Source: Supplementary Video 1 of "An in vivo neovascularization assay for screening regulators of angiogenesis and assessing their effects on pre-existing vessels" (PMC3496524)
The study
The authors place a fibrin/collagen gel in a small plastic cylinder on the chorioallantoic membrane (CAM) of chick embryos. A nylon mesh (grid) separates the gel from the membrane, so vessels above the grid count as new. They use it to test factors and drugs on new and pre-existing vessels.

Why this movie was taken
It is the saline (control) recording of a live vascular permeability test; a second video follows after human VEGF-A is applied. Six days after implantation, 155 kDa TRITC-dextran (red) was injected into the circulation; it labels blood plasma, and red outside vessels would be escaped dextran. According to the methods, 10 µl of saline was put on the area where vessels grow through the grid. CAM vessels and neovessels are in view. Single panel, fluorescence stereomicroscope, stated rate 1 image per second for 15 min; the printed clock runs from 10:56:26 to 11:10:24. Scale bar 100 µm. The gel's growth factor is not stated for this recording.

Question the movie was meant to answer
How does the dextran signal inside and outside the vessels behave over time with saline alone?

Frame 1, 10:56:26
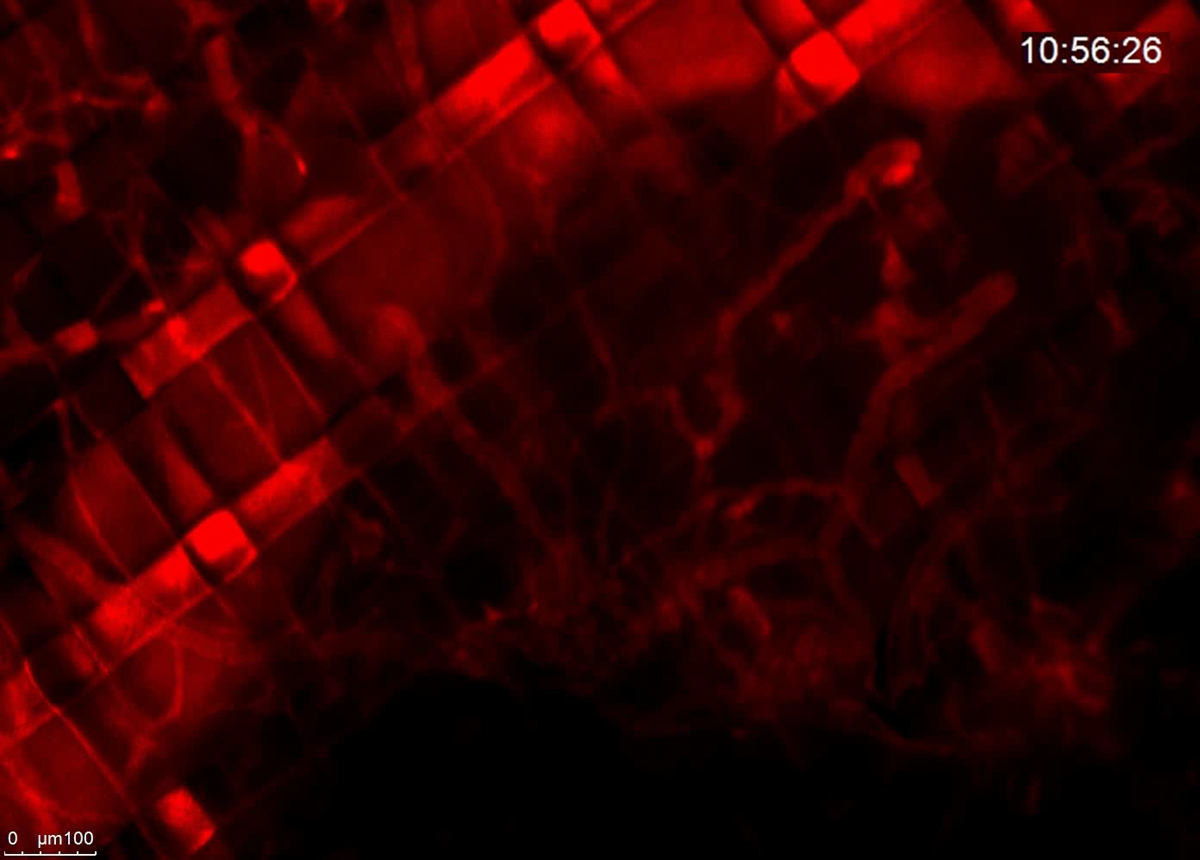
The chick's chorioallantoic membrane is a dense, blood-perfused gas-exchange organ, and here its endothelium has been drawn into a fibrin/collagen gel, sending new vessels up through the nylon mesh. Endothelial cells seal these tubes with adherens and tight junctions. A 155 kDa dextran is large enough that an intact wall should hold most of it in the plasma, so its escape reports loosened junctions or other large-solute routes across the wall. VEGF-A is known to open such routes within minutes; this saline recording asks how much leak, or how much change in signal, occurs without it.

At this point the neovessels are connected to the circulation, since dextran fills winding, branching tubes beyond the mesh strands. Many are roughly 20–40 µm across, wider than typical capillaries and irregular in course, which suggests an immature, still remodelling network. Some end bluntly, either as growing tips or where the vessel leaves the focal plane. Much of the tissue between them is dark, so plasma tracer is largely confined there. Hazy signal fills several mesh openings; it could be dextran already leaked and pooled, or out-of-focus CAM vessels beneath. The brightest blocks follow the mesh geometry, so fibre optics probably contribute. One frame cannot separate these; the baseline has to be followed over time.

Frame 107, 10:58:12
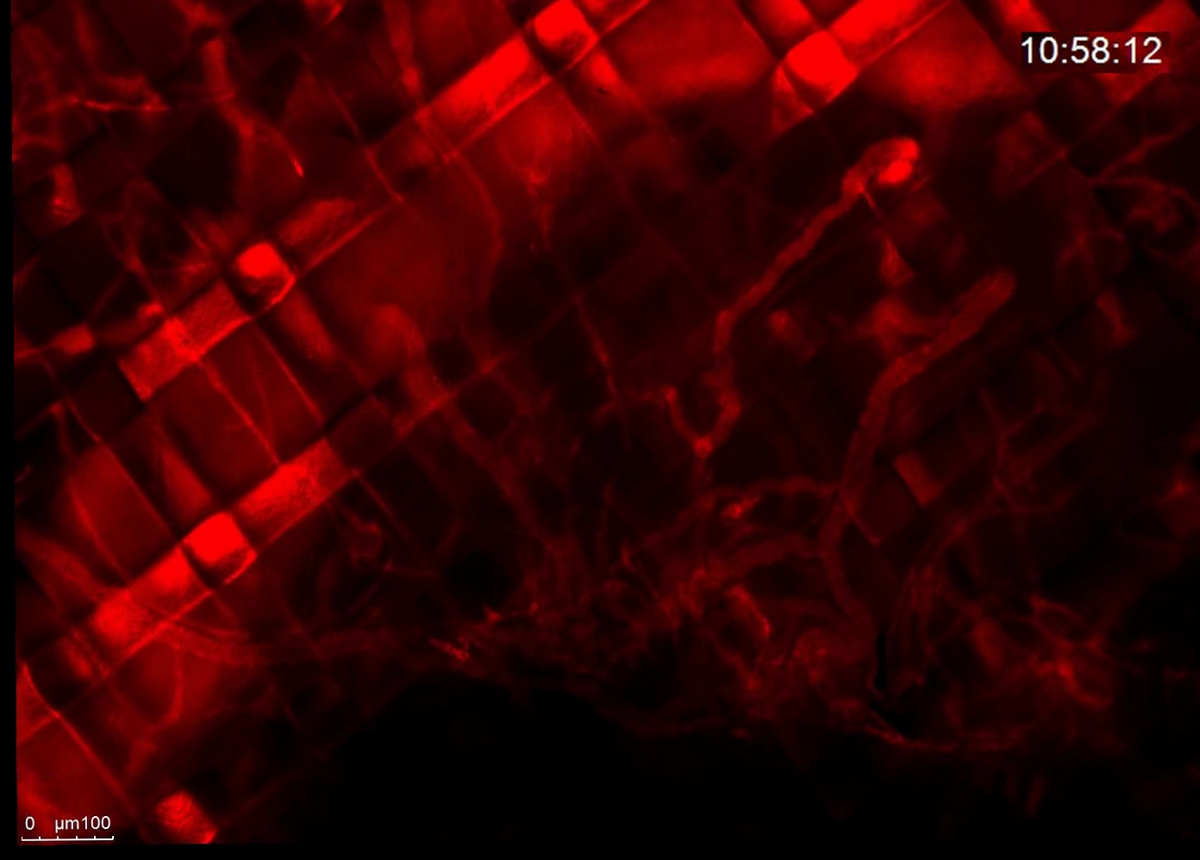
The neovessels keep carrying dextran along the same tubes with no halo around them, but the tissue signal does not simply stay constant. While the preparation lies still, from 10:56:50 to 10:57:16, neither the vessels nor the dark tissue between them changes. Once small shifts resume, the whole field brightens: dark tissue rises by roughly 30%, the vessels by about 15–40% and the mesh openings by less than 10%.

Newly escaped dextran would be expected to start beside particular vessels and spread from them. Here vessels and surroundings brighten together around movement, which fits a change of depth or illumination, or more tracer in the plasma, better than leak, although a thin diffuse leak cannot be excluded. A first excursion of almost 50 µm at 10:56:42 also shows that the preparation is not mechanically quiet.

Vessel edges are sharper now, which again suggests a depth change and should not be read as new growth. The winding vessel turns in a hook above the tangle, and its other end is a bright bulb, so neither end need be a growing sprout tip.

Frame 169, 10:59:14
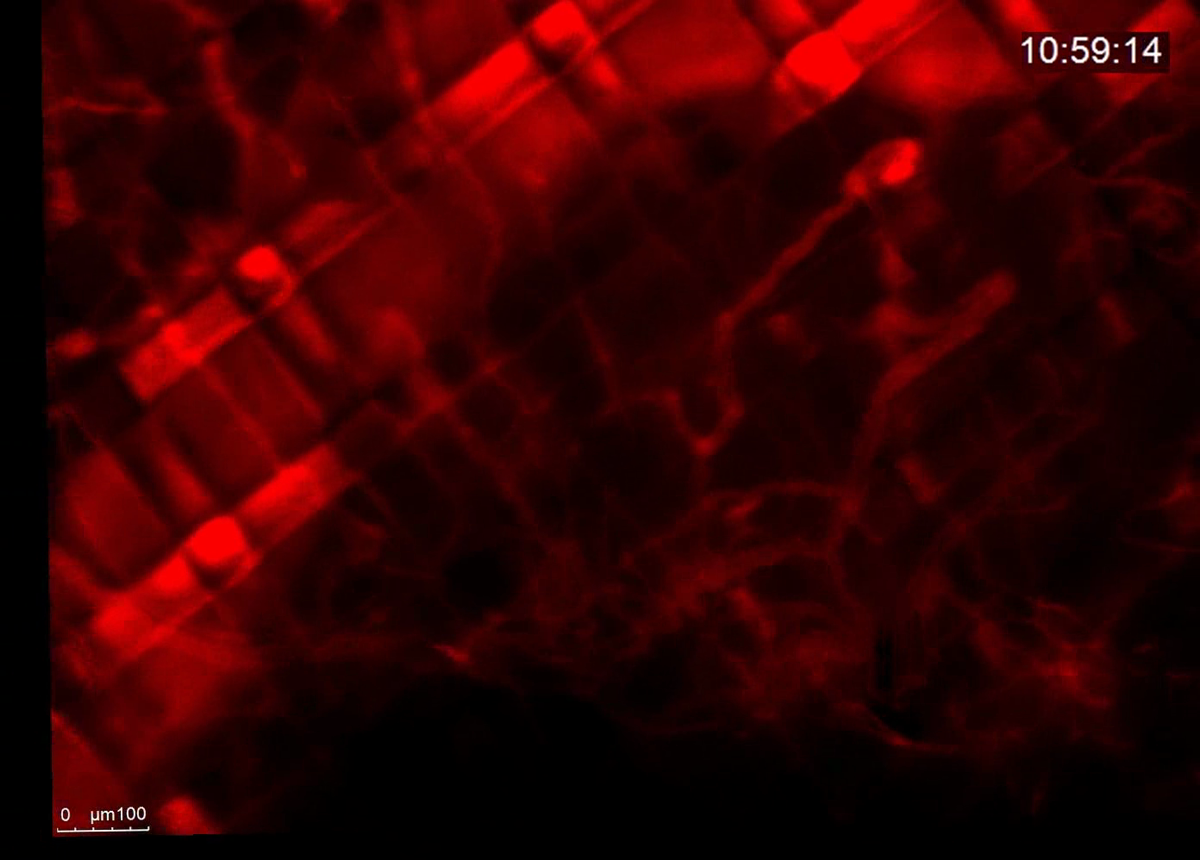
The neovessels show no sign of opening their walls to dextran, although the whole preparation has begun to jolt. Vessels and mesh shift together by about 70 µm at 10:58:52 and by nearly 60 µm at 10:59:02, each followed by a partial return, with another swing around 10:59:10. After the second jolt, signal from vessels and nylon smears across the field and then resolves back into the same tubes. Escaped 155 kDa dextran could not return to the plasma that fast, and leak would not blur the nylon as well, so this was defocus and movement. Embryo or membrane movement could have caused it, as could handling such as adding the saline; the frames do not show which.

The long winding vessel and its wider neighbour keep their courses. The dark tissue between them is no brighter at the end of the interval than at its start, so the jolting has not driven a general escape of tracer. The finest vessels and the mesh look softer, which focus explains better than lost perfusion. Slow leak remains untested, because small intensity differences cannot be trusted across these focus changes.

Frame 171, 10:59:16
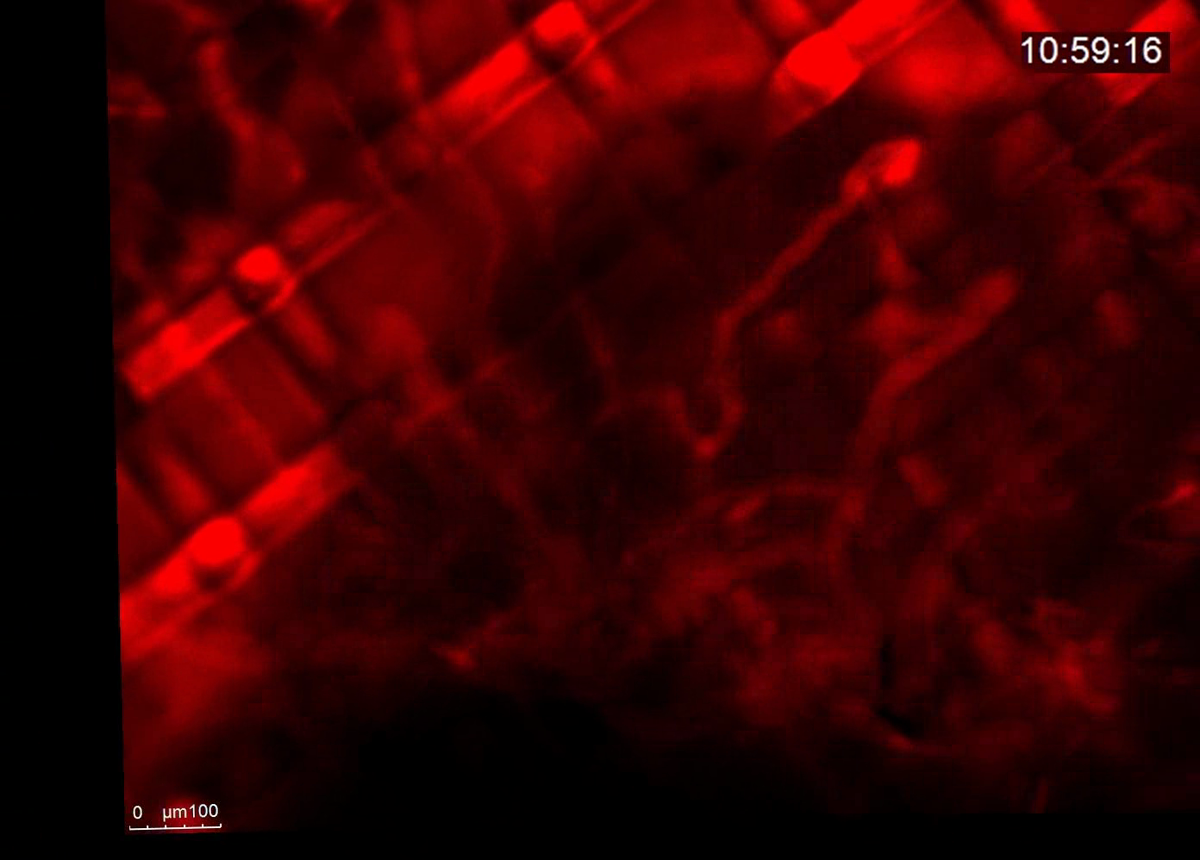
The whole membrane, with its neovessels and mesh, has moved as one piece while the vessel walls show no sign of leaking. The recorded field and its scale bar jump by roughly 80 µm, yet vessels and nylon stay registered with each other. This implies that the movie was aligned afterwards, and that the preparation moved relative to the camera within two seconds. It strengthens the earlier reading of mechanical movement. Embryo motion or rhythmic amnion contraction, both known in chick eggs, could cause it, but so could handling.

The finest vessels and the tangled base blur and fade, while the winding vessel and its wider neighbour keep their courses. Real loss of plasma from many small vessels at once is unlikely; they have more probably left the focal plane. The faint veil where they blurred is therefore not evidence of escaped dextran, and vessels missing at the shifted edge have simply left the field.

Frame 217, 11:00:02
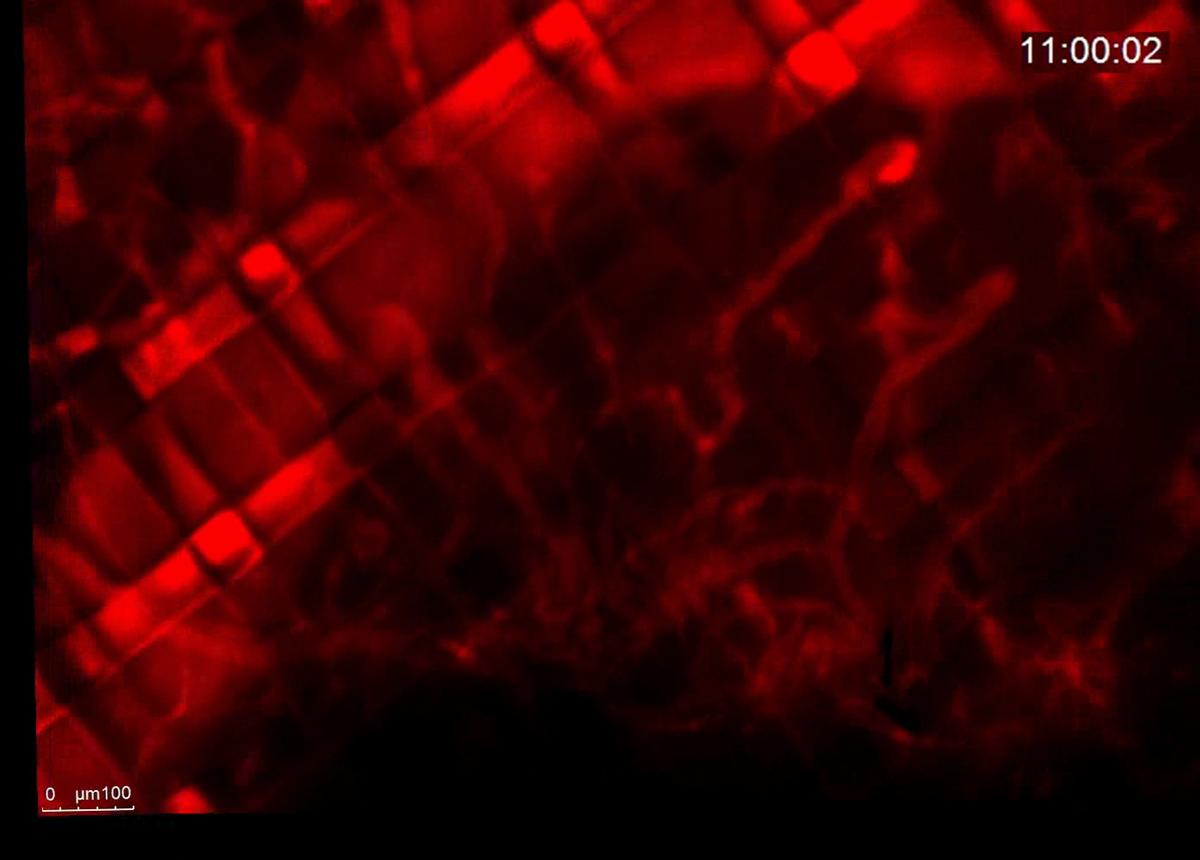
The neovessels come through the movement still filled with plasma, and their walls still appear to hold most of the dextran. Within eight seconds of the last frame, the fine vessels and the tangled base are sharp again along their old courses, with dark tissue between them. This supports the earlier reading that they had left focus, not lost flow, and the return of that dark background means the veil was not escaped tracer.

From 10:59:24 to 10:59:46 the preparation is nearly still, and the dark tissue stays level. Over the same seconds the tangle and one large mesh opening by the upper strand brighten by about 5%. That is small enough for a slight depth change, but it is local, so it may be early tracer accumulation. A wide curved tube crossing a mesh strand at the edge of the field is clear here, as it was at the start; some of the haze in the openings is therefore plasma inside vessels.

By this frame the preparation has shifted again by about 30 µm, and the finest vessels soften once more. Repeated movement makes embryo or amnion motion somewhat more likely than a single touch, but handling is not excluded.

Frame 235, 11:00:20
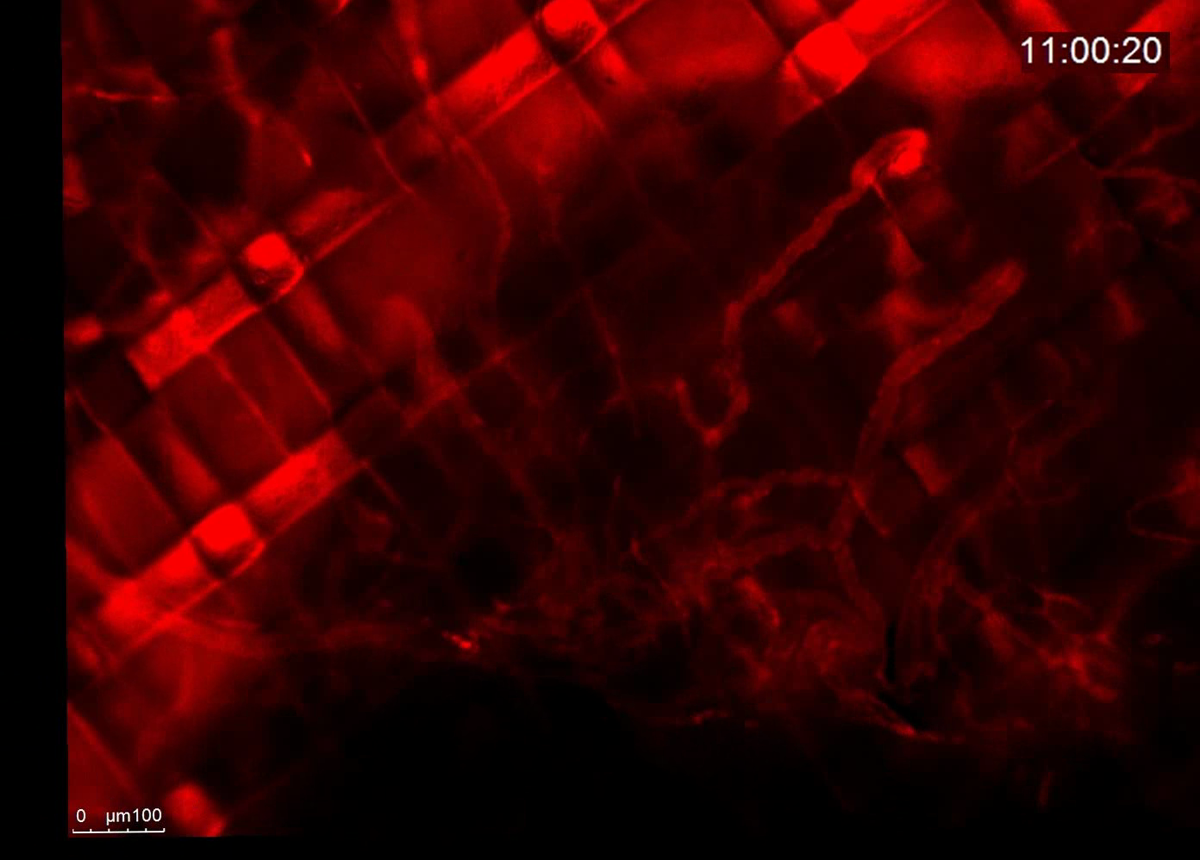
The neovessels are keeping dextran inside their walls while the whole preparation continues to jolt. The field swings by nearly 60 µm at 11:00:04, and again by about 45 µm at 11:00:18, when the fine vessels soften; two seconds later they are crisp once more, with dark tissue still between them. Displacement that reverses this quickly and recurs fits bouts of embryo or amnion movement better than one touch, although handling is not excluded.

The better focus also clarifies the plumbing. The winding vessel's far end is a bright loop or bulb, from which a thin dextran-filled branch runs toward the wider neighbour and fades into hazy patches before reaching it. This strengthens the reading of a bend or junction over a blind sprout tip. The patches between have straight edges like the mesh, so whether the branch truly joins the neighbour is open. Parts of the larger tubes look brighter along their margins, perhaps because red cells exclude dextran from the core, though tracer at the wall could look similar.

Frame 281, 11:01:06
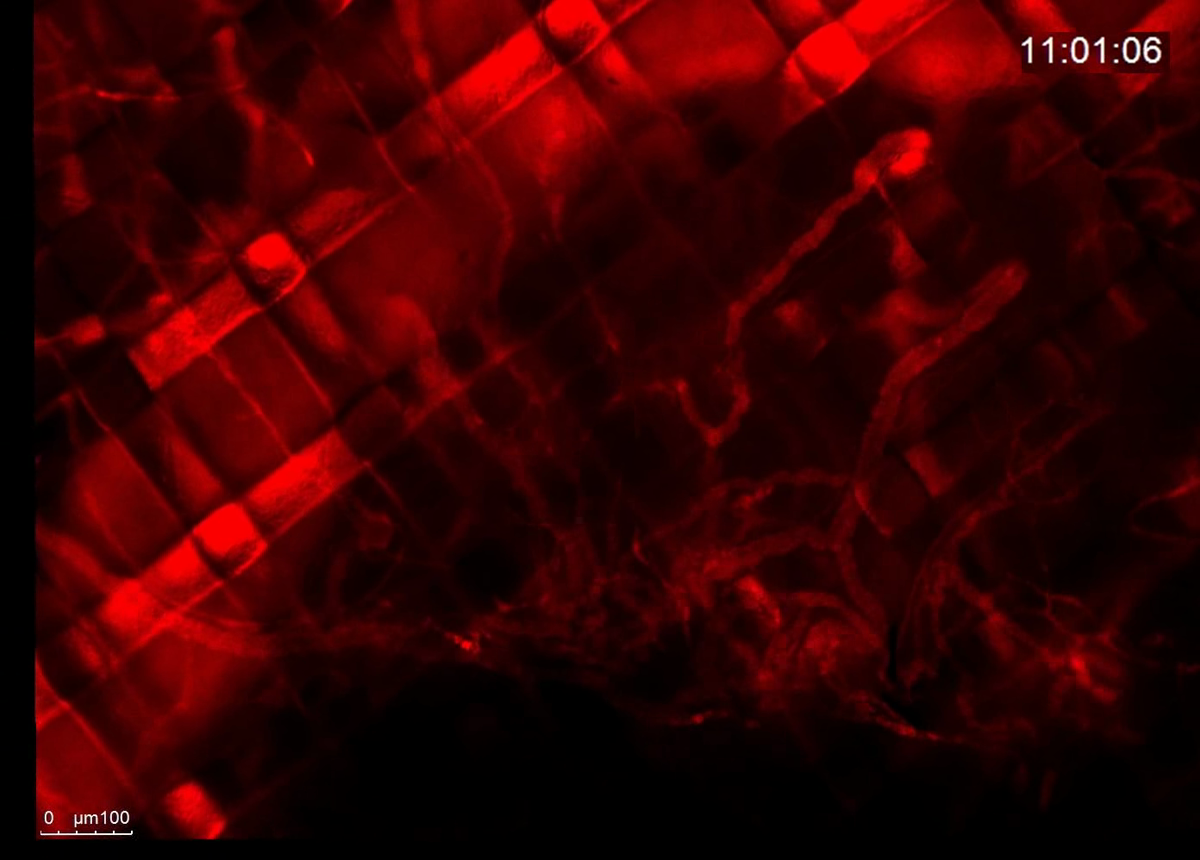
Most neovessels hold their dextran, but the tangled base and one large mesh opening by the upper strand are slowly gaining signal. After a last drift of about 30 µm the preparation stays almost still for some 40 seconds, the fairest look at the walls so far. During it the dark tissue and the wide vessel do not change at all, while the tangle brightens by about 13% and the mesh opening by about 8%. A gain confined to these places, with the reference tissue level, is what slow local escape or trapping of tracer would give; a slight depth change in the tangle could also contribute.

No halo spreads from the winding vessel or its wide neighbour, and the jolting has left no obvious tear or burst of escaped plasma. This quiet spell fits a pause between bouts of embryo or amnion movement, or settling after handling.

The winding vessel's hooked end nearer the tangle continues as a thin dextran-filled branch, so it is probably a bend in a perfused path. A fine vessel nearby fades partway along its length; a small tilt or depth change explains this more simply than loss of flow.

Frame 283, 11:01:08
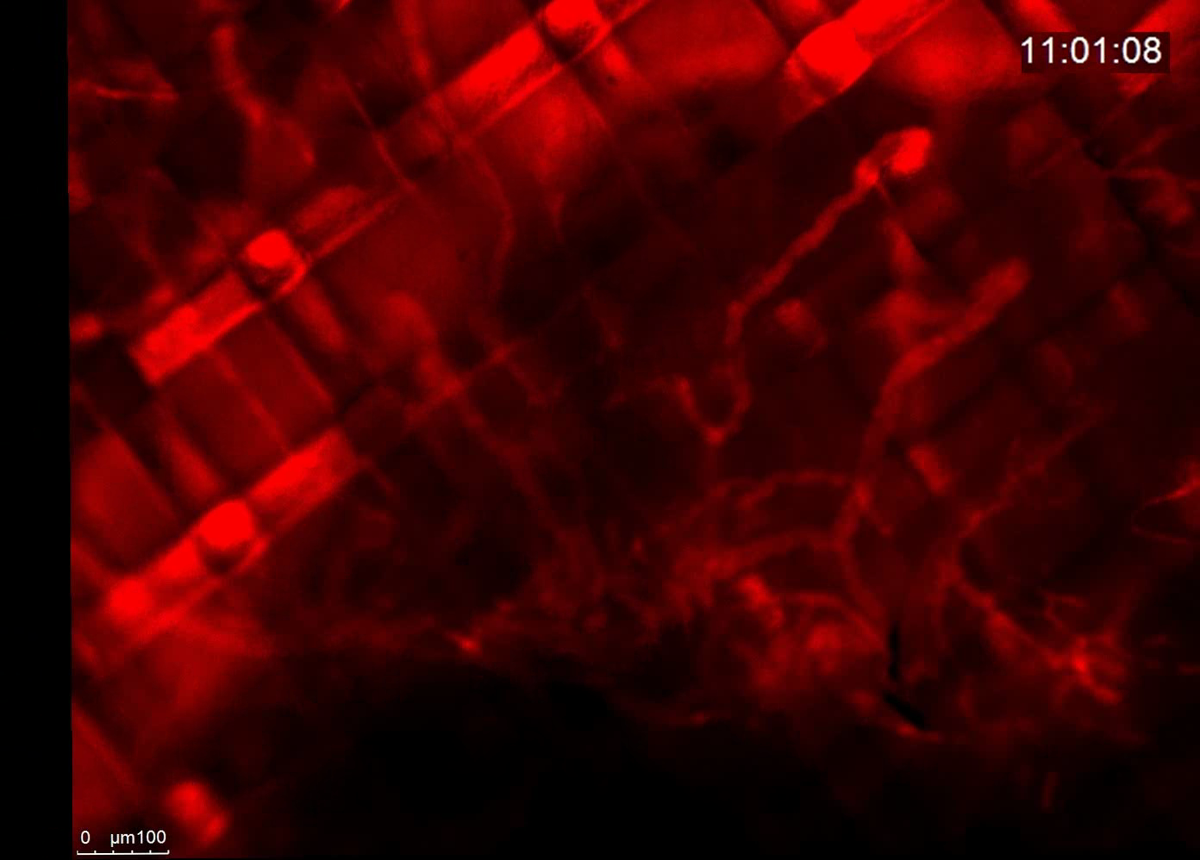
The quiet spell ends: the membrane, neovessels and mesh jolt together again, by roughly 45 µm within two seconds, so the drift in the last note was a pause and not the final movement. Another jolt after half a minute of stillness fits intermittent embryo or amnion movement, and makes simple settling after one touch less likely, although repeated handling remains possible.

The neovessel walls give no sign of opening. The wide curved tube crossing the mesh and the fine vessels around it fade into a diffuse veil, but the nylon beside them softens too, so this is defocus and not escaped dextran or lost plasma. The winding vessel, its looped end and its wider neighbour stay recognisable on the same courses. That uneven loss suggests the preparation tilted, or that these vessels lie at different depths. Fine-vessel leak cannot be judged until focus returns.

